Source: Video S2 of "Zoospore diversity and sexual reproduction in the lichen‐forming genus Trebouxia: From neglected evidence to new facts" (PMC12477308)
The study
The authors grow axenic cultures of four Trebouxia species, single-celled green algae that live as partners in lichens. They follow living, unfixed cells by light microscopy to learn what the flagellate (swimming) cells look like, how they behave and what becomes of them. Scanning electron microscopy and a search for meiotic genes complement this.

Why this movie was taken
It is one of the live recordings of flagellate cells. The species is Trebouxia vagua, originally isolated from the lichen Bagliettoa marmorea. Cells grown for about 3 weeks on solid medium were suspended in liquid Bold's Basal Medium and placed on a thin layer of the same medium with agar on a microscope slide, without a coverslip. Single panel, transmitted light, colour camera, no stain or fluorescent marker; the colours are those of the camera image. The printed scale bar reads "200pixel"; its real length is not given. No clock is printed, and the frame interval is not stated; many frames are duplicates.

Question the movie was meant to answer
What, if anything, changes in and around the cell groups during the recording, and what are the shape, origin and movement of any flagellate cells seen?

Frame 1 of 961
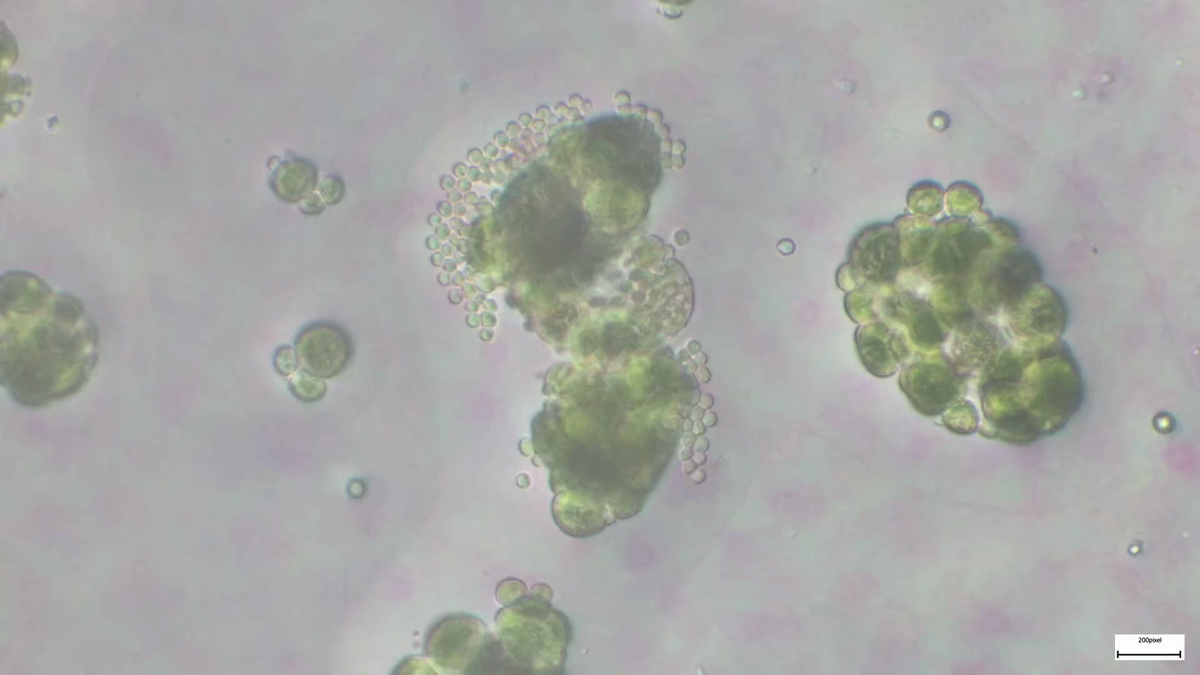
Trebouxia vagua lives as single walled green cells, each largely filled by one lobed chloroplast that makes sugar in the light and, in a lichen, feeds the fungus. From other work on the genus, a grown cell stops enlarging and divides its contents repeatedly inside the mother wall, making a sporangium. The daughters may be walled, non-motile spores (autospores or aplanospores) or naked cells with two flagella, which can act as zoospores or possibly gametes. Moving colonies from solid medium into liquid gives flagellates water to swim in, so the recording tests whether any emerge, from where, and how they move.

At the start, the culture holds several stages side by side. Large, dense green cells form packed groups, probably descendants that stayed together after division. Much smaller, pale, round cells fringe the central group in sheets and rows; their uniform size suggests batches of released daughters, either walled spores or flagellates that have settled and rounded up. Between the group's two dense lobes bulges a paler body with a smooth, curved outer boundary and finely granular contents, which I read as a sporangium divided into many small cells. It is the likeliest release site, although a degenerating cell could look similar. Flagella cannot be resolved here, and one still frame cannot show swimming.

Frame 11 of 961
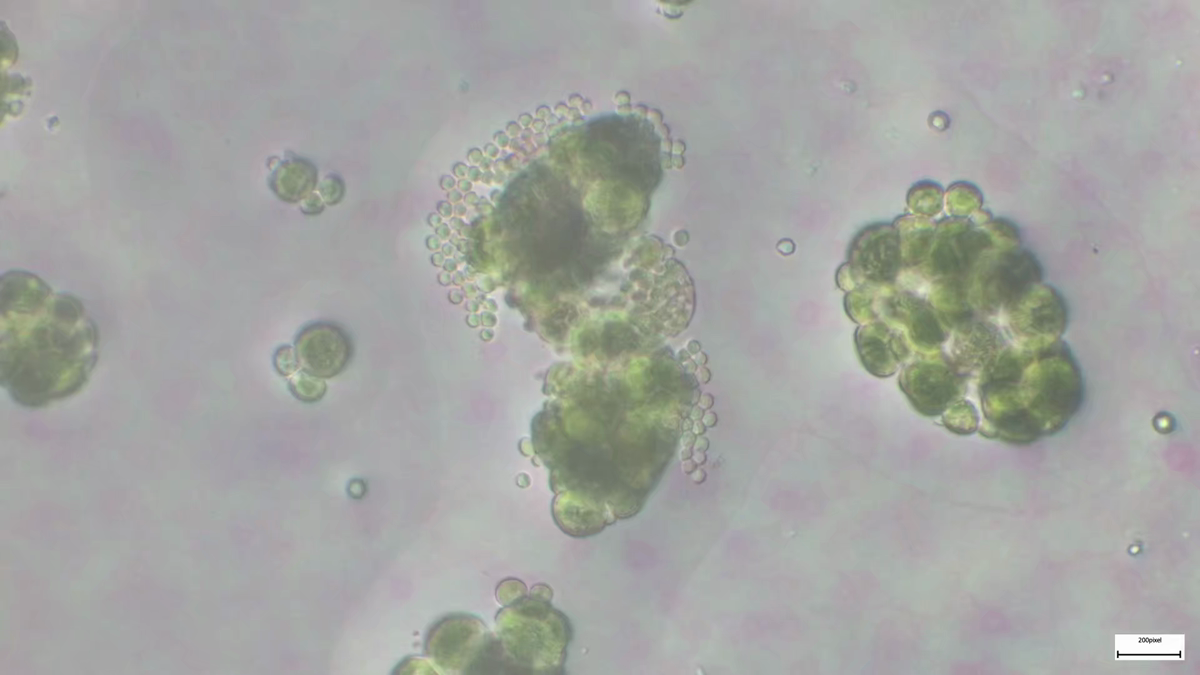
The pale body between the two dense lobes is the active site: its contents shift and it is already beginning to enlarge. Its smooth outer margin moves outward by roughly a tenth of a small-cell diameter over these few frames, and the bodies inside move mostly together in the same direction, keeping their neighbours. That pattern suggests a brood carried passively by an expanding envelope or matrix, rather than daughters swimming about inside. It strengthens the sporangium reading, because Brownian jostling in a dying cell would shuffle the granules without moving the margin.

The surrounding small, pale cells hold their places, as do the lone cells in the medium, so a current or stage drift does not explain the shift. That stillness fits walled spores or settled, rounded cells better than active swimmers. No cell is seen to leave the sporangium, and no flagella are resolved.

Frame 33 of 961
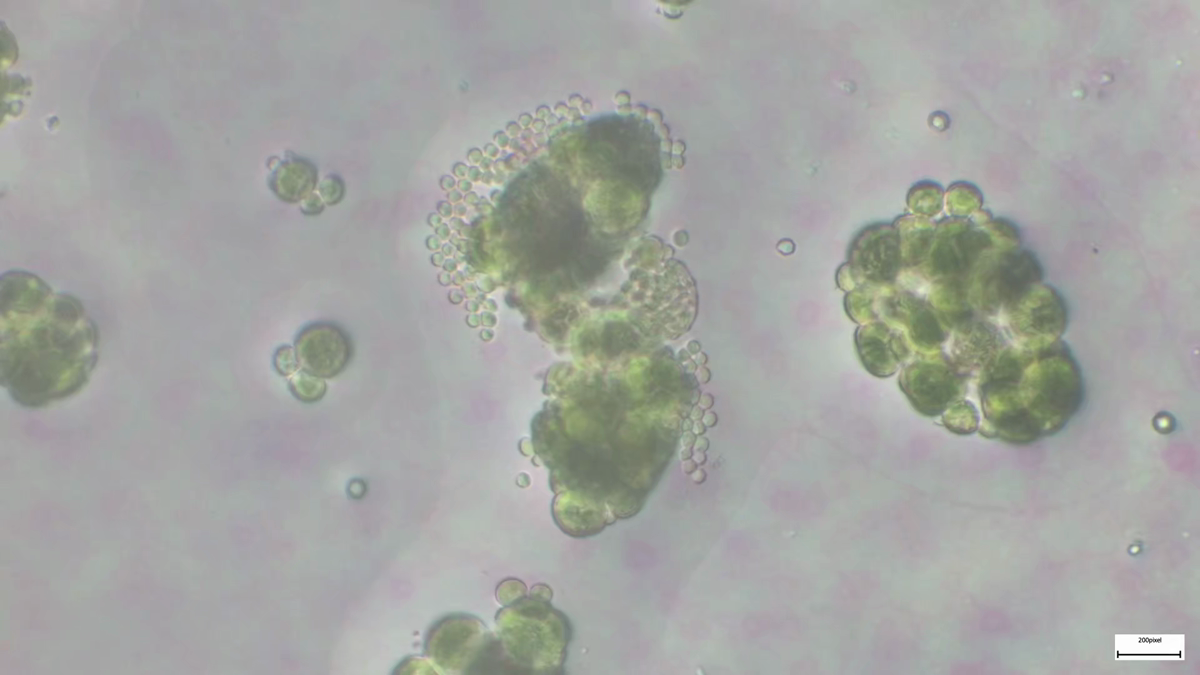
The pale sporangium keeps swelling, and its daughters travel outward with it as a packed crowd. The smooth, closed outer margin advances steadily, most on the side toward the lower lobe, while neighbouring cells hold still and keep their sharpness, so drift or a focus change does not explain it. Water uptake by a matrix, a softening wall, or daughters loosening and pressing outward could each produce such slow expansion.

Inside, many daughters show narrow, slanted outlines. They drift together with a slight overall rotation, so most of the changed pattern comes from transport; a little individual turning may be added. The narrow shapes suit naked cells better than round autospores, but motility inside cannot be claimed, since flagella are unresolved and no daughter clearly swims past another.

The dark interior of the upper dense lobe also edges very slightly into the clear gap beside the sporangium, a hint that something deeper in that lobe is expanding too.

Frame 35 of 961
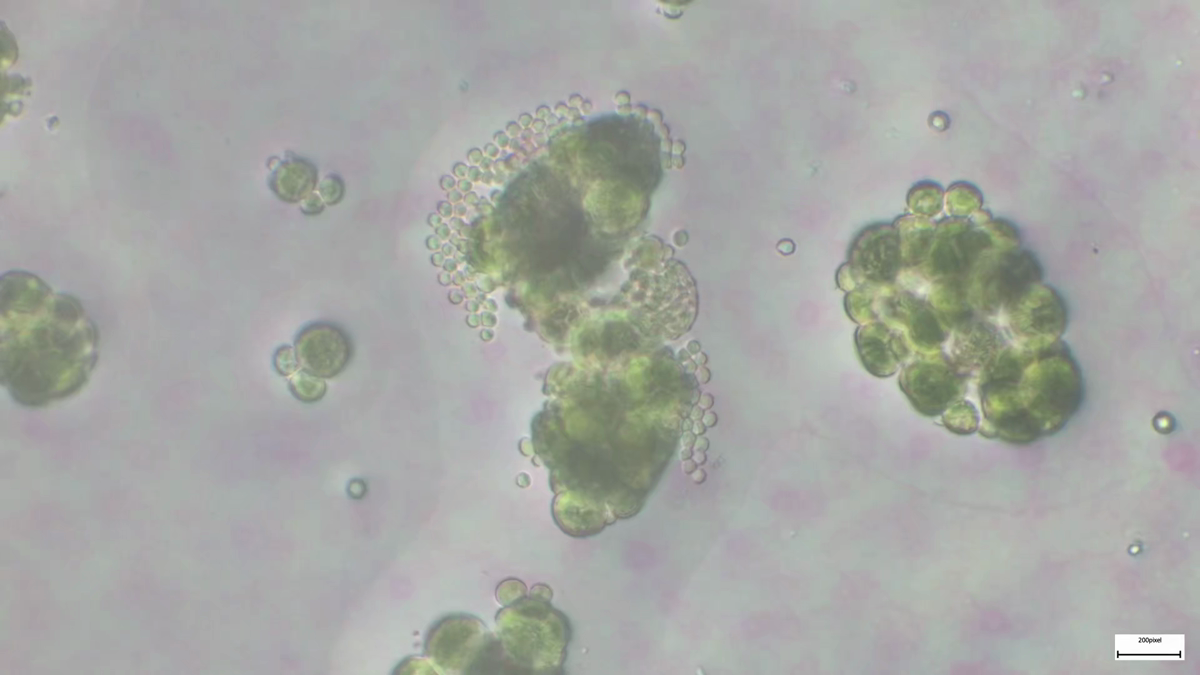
Nothing in these two frames marks a new step: the daughters stay packed inside a smooth, closed margin, in practically the same arrangement. The slight overall change in texture also affects the empty medium, so it is image compression rather than sudden reshuffling. The swelling seen earlier is too slow to show over so short a step, and there is no opening.

The separate compact group may hold a second sporangium. Between its large green cells lies a pale body packed with fine grains, unlike the lobed chloroplasts around it. Its grains stay in place, so this is a candidate by structure only. The neighbouring green cells and small fringing cells stay put, and no swimmer appears in the medium.

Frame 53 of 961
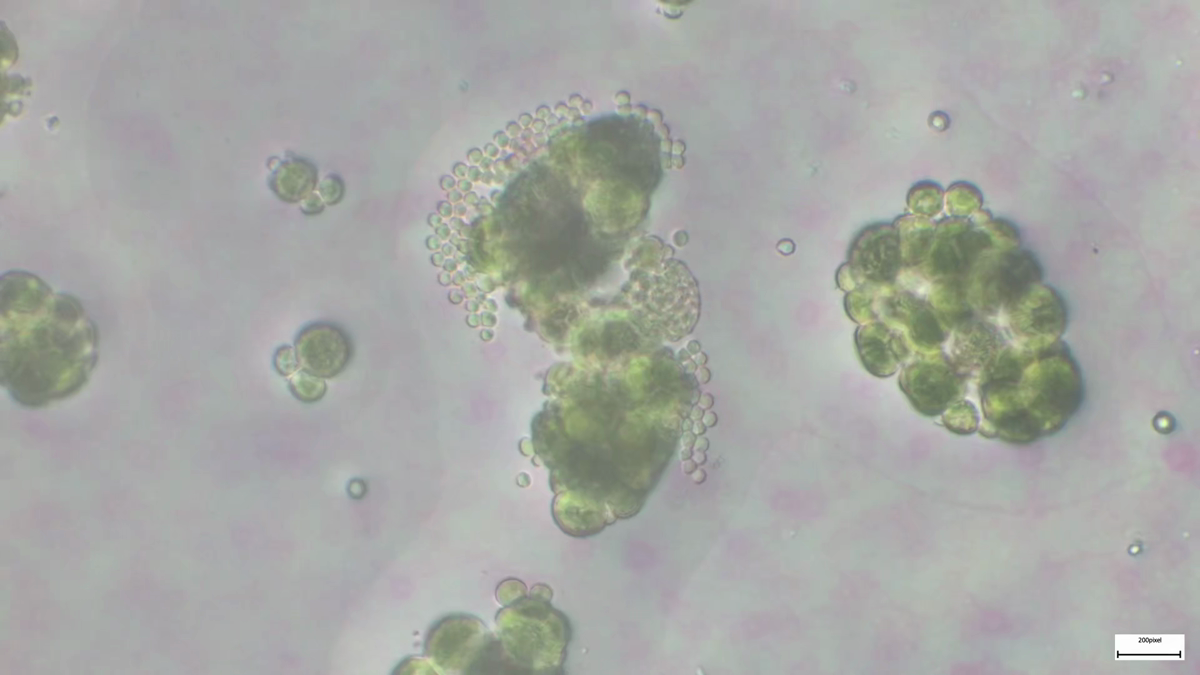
The pale sporangium is clearly swelling: its outer margin creeps steadily outward while neighbouring cells hold their places and stay equally sharp. The advance is greatest on the side facing the lower lobe, where the free margin bulges toward the fringing cells. Probably the envelope is softening, a matrix inside is taking up water, or the daughters are loosening and pressing on it. The margin stays smooth and closed.

The daughters move outward together as the body grows, with neighbours largely kept, which looks like a passive crowd in an expanding container. Some now show rounder profiles where slanted, narrow ones lay before. Elongated cells tilted end-on by this movement would do this, so outline alone does not establish the daughters' shape. Flagella remain unresolved, and the compact group's candidate sporangium shows no change.

The dark mass inside the upper lobe continues to edge into the clear gap, at a slow, even rate.

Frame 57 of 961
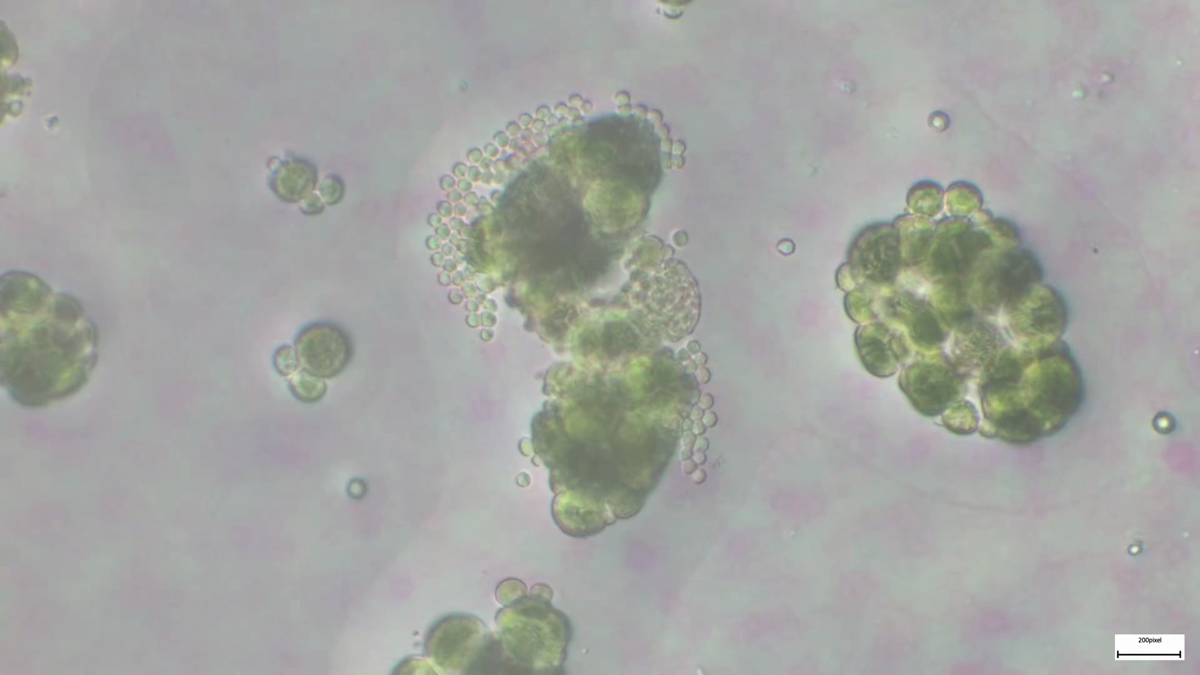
The daughters in the pale sporangium stay packed and enclosed, with almost the same arrangement as at the last view. No exchange of round for narrow outlines can be made out beyond the small texture change that affects the whole image. The margin stays smooth and closed; the slow swelling advances too little over four frames to add evidence.

In the compact group, the fine-grained body between the large green cells keeps its grain pattern as exactly as the chloroplasts beside it. It may still be a sporangium, but nothing shows stirring contents. No daughter is seen leaving either body, and no swimmer appears in the medium.

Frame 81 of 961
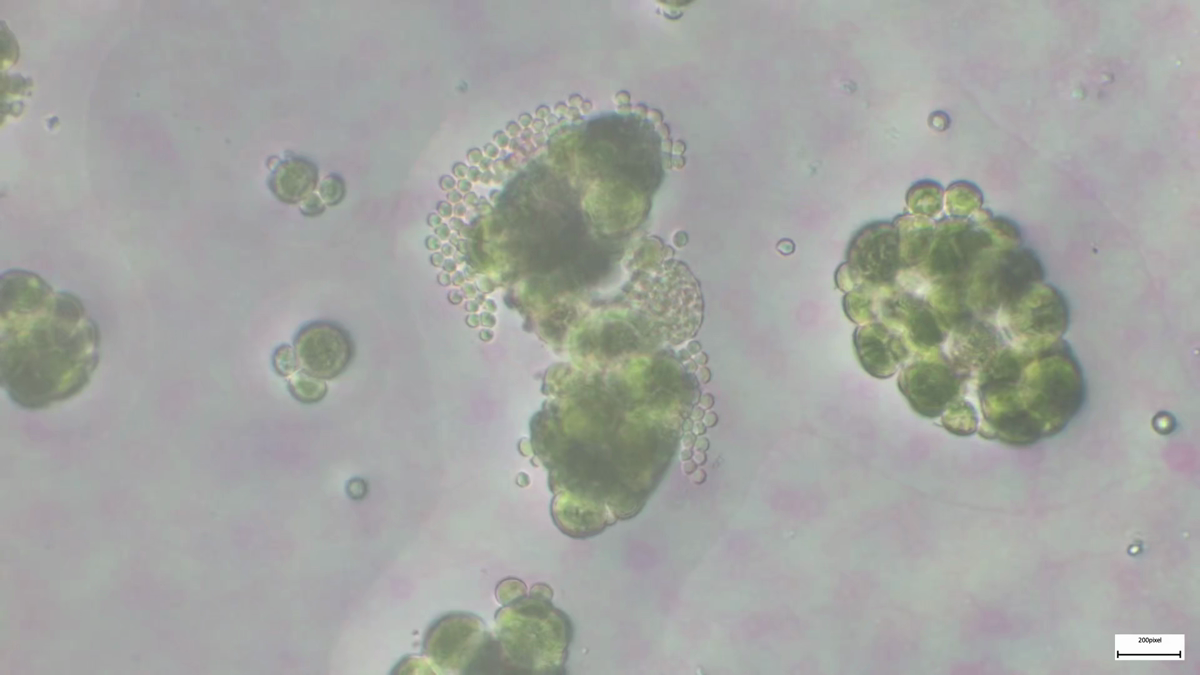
The pale sporangium goes on enlarging at a steady pace. Its free margin lies farther out again, well beyond the very small shift shared by the other groups, and it has now closed much of the space to the fringing cells below it. Water uptake by a softening wall or matrix, or daughters loosening and pushing apart, could produce this; the frames cannot separate these causes.

The daughters now look like a finer mosaic of small profiles. Outward transport accounts for much of the new arrangement, and a slight focus change at the end of the interval, which also alters the chloroplasts, probably contributes. Individual motility is therefore not shown. The fringing cells keep the same rows, as expected of settled or walled cells.

The dark mass in the upper lobe advances farther across the clear gap with a convex front. Two bodies thus seem to be expanding side by side. The margin stays closed, and the candidate in the compact group is unchanged.

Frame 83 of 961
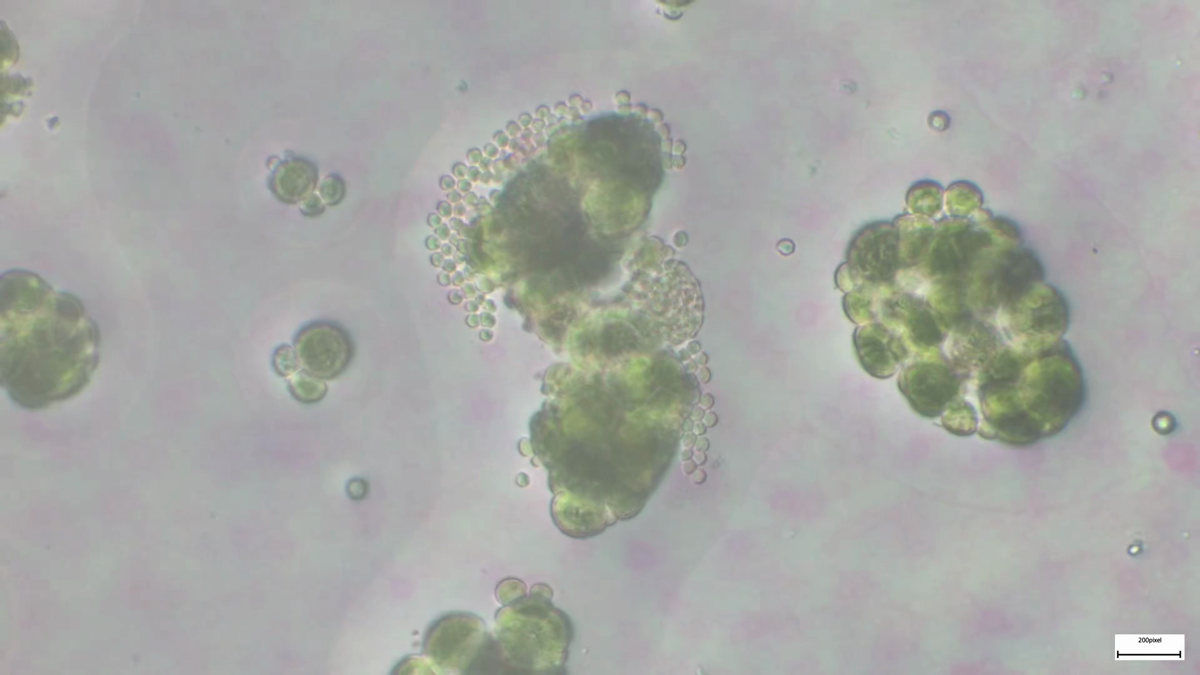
The sporangium does not visibly change in these two frames. Its daughters keep their arrangement inside a smooth, closed envelope; the slightly different grain of their mosaic is matched by changes in the empty medium and adds no evidence of movement. Release is evidently not a matter of rapid agitation from within at this stage, but of slow enlargement, too slow to register here.

In the compact group, the candidate second sporangium keeps its grain pattern as well as the cells around it. The fringing cells and the single cells in the medium hold their places, and no daughter is seen escaping or swimming.

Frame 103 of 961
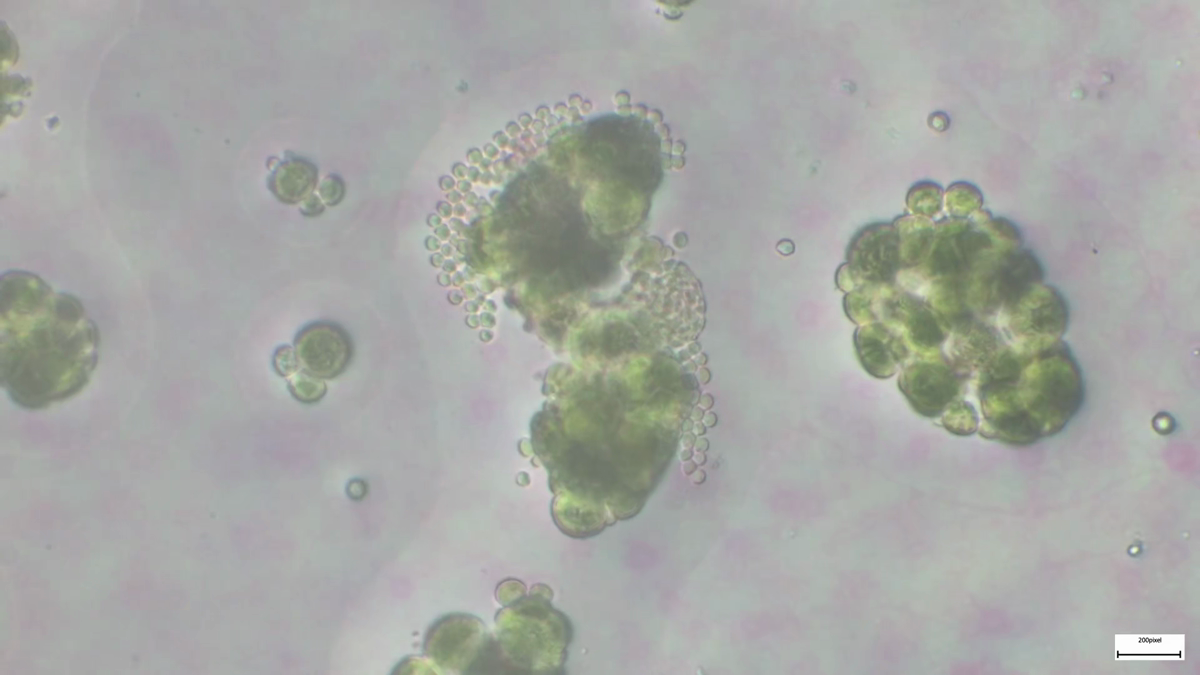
The pale sporangium is still swelling while staying closed. Its free margin moves outward a little more and now comes close to the fringing cells below it, whereas the lone cells in the medium keep their places. The daughters are carried along together, with neighbours largely kept, so slow expansion of the whole body explains what is visible better than active turning inside it. Other green algae loosen the mother wall enzymatically: in *Chlamydomonas*, the flagella of the still-enclosed daughters shed vesicles carrying a wall-breaking enzyme, sporangin (PMC5607191). Something similar could be at work here, but water uptake by a matrix would look the same.

The dark mass in the upper lobe keeps pushing across the clear gap at its own steady rate, with a rounded front. A second, thicker sporangium expanding there is a reasonable guess. Flagella remain unresolved, no daughter is escaping, and the compact group's candidate shows no change.

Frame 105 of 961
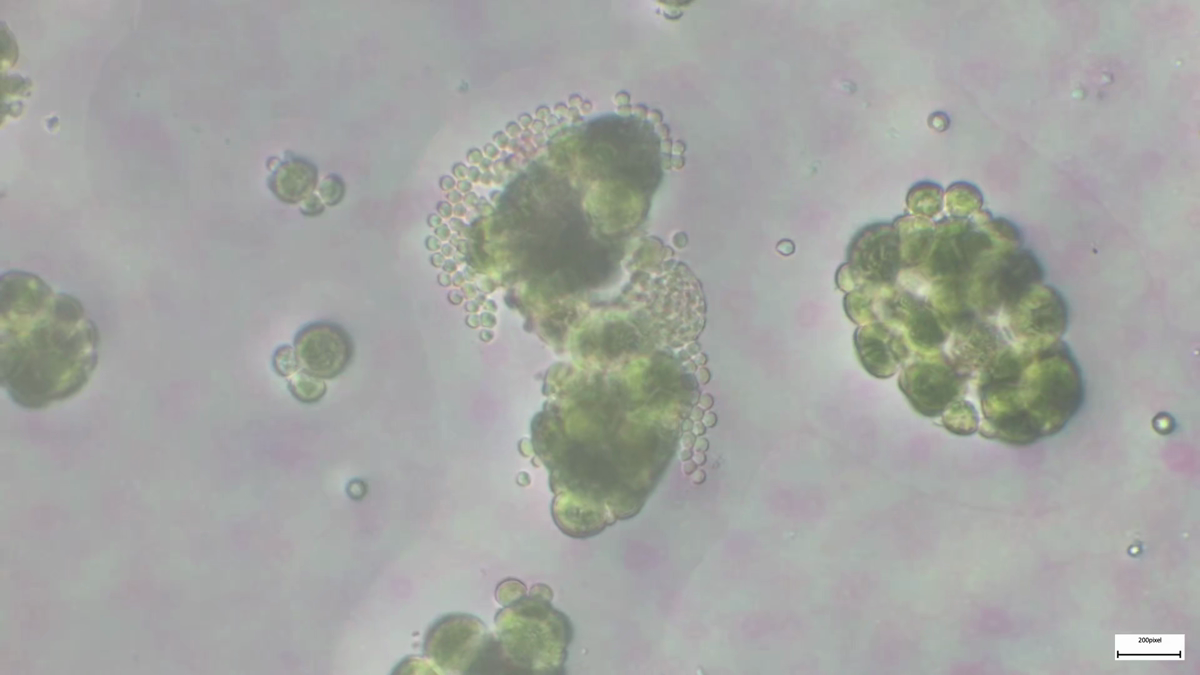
The daughters stay enclosed in the pale sporangium, and nothing in these two frames shows a new step toward release. Their fine mosaic looks slightly different, but the faint texture of the empty medium and of the other groups changes just as much, so the difference is image compression.

The envelope's outer margin stays smooth, closed and in place, because its swelling is too slow to show over such a short step. The fringing cells keep their rows, as walled or settled cells would. In the compact group, the candidate second sporangium is unchanged. No daughter escapes or swims.

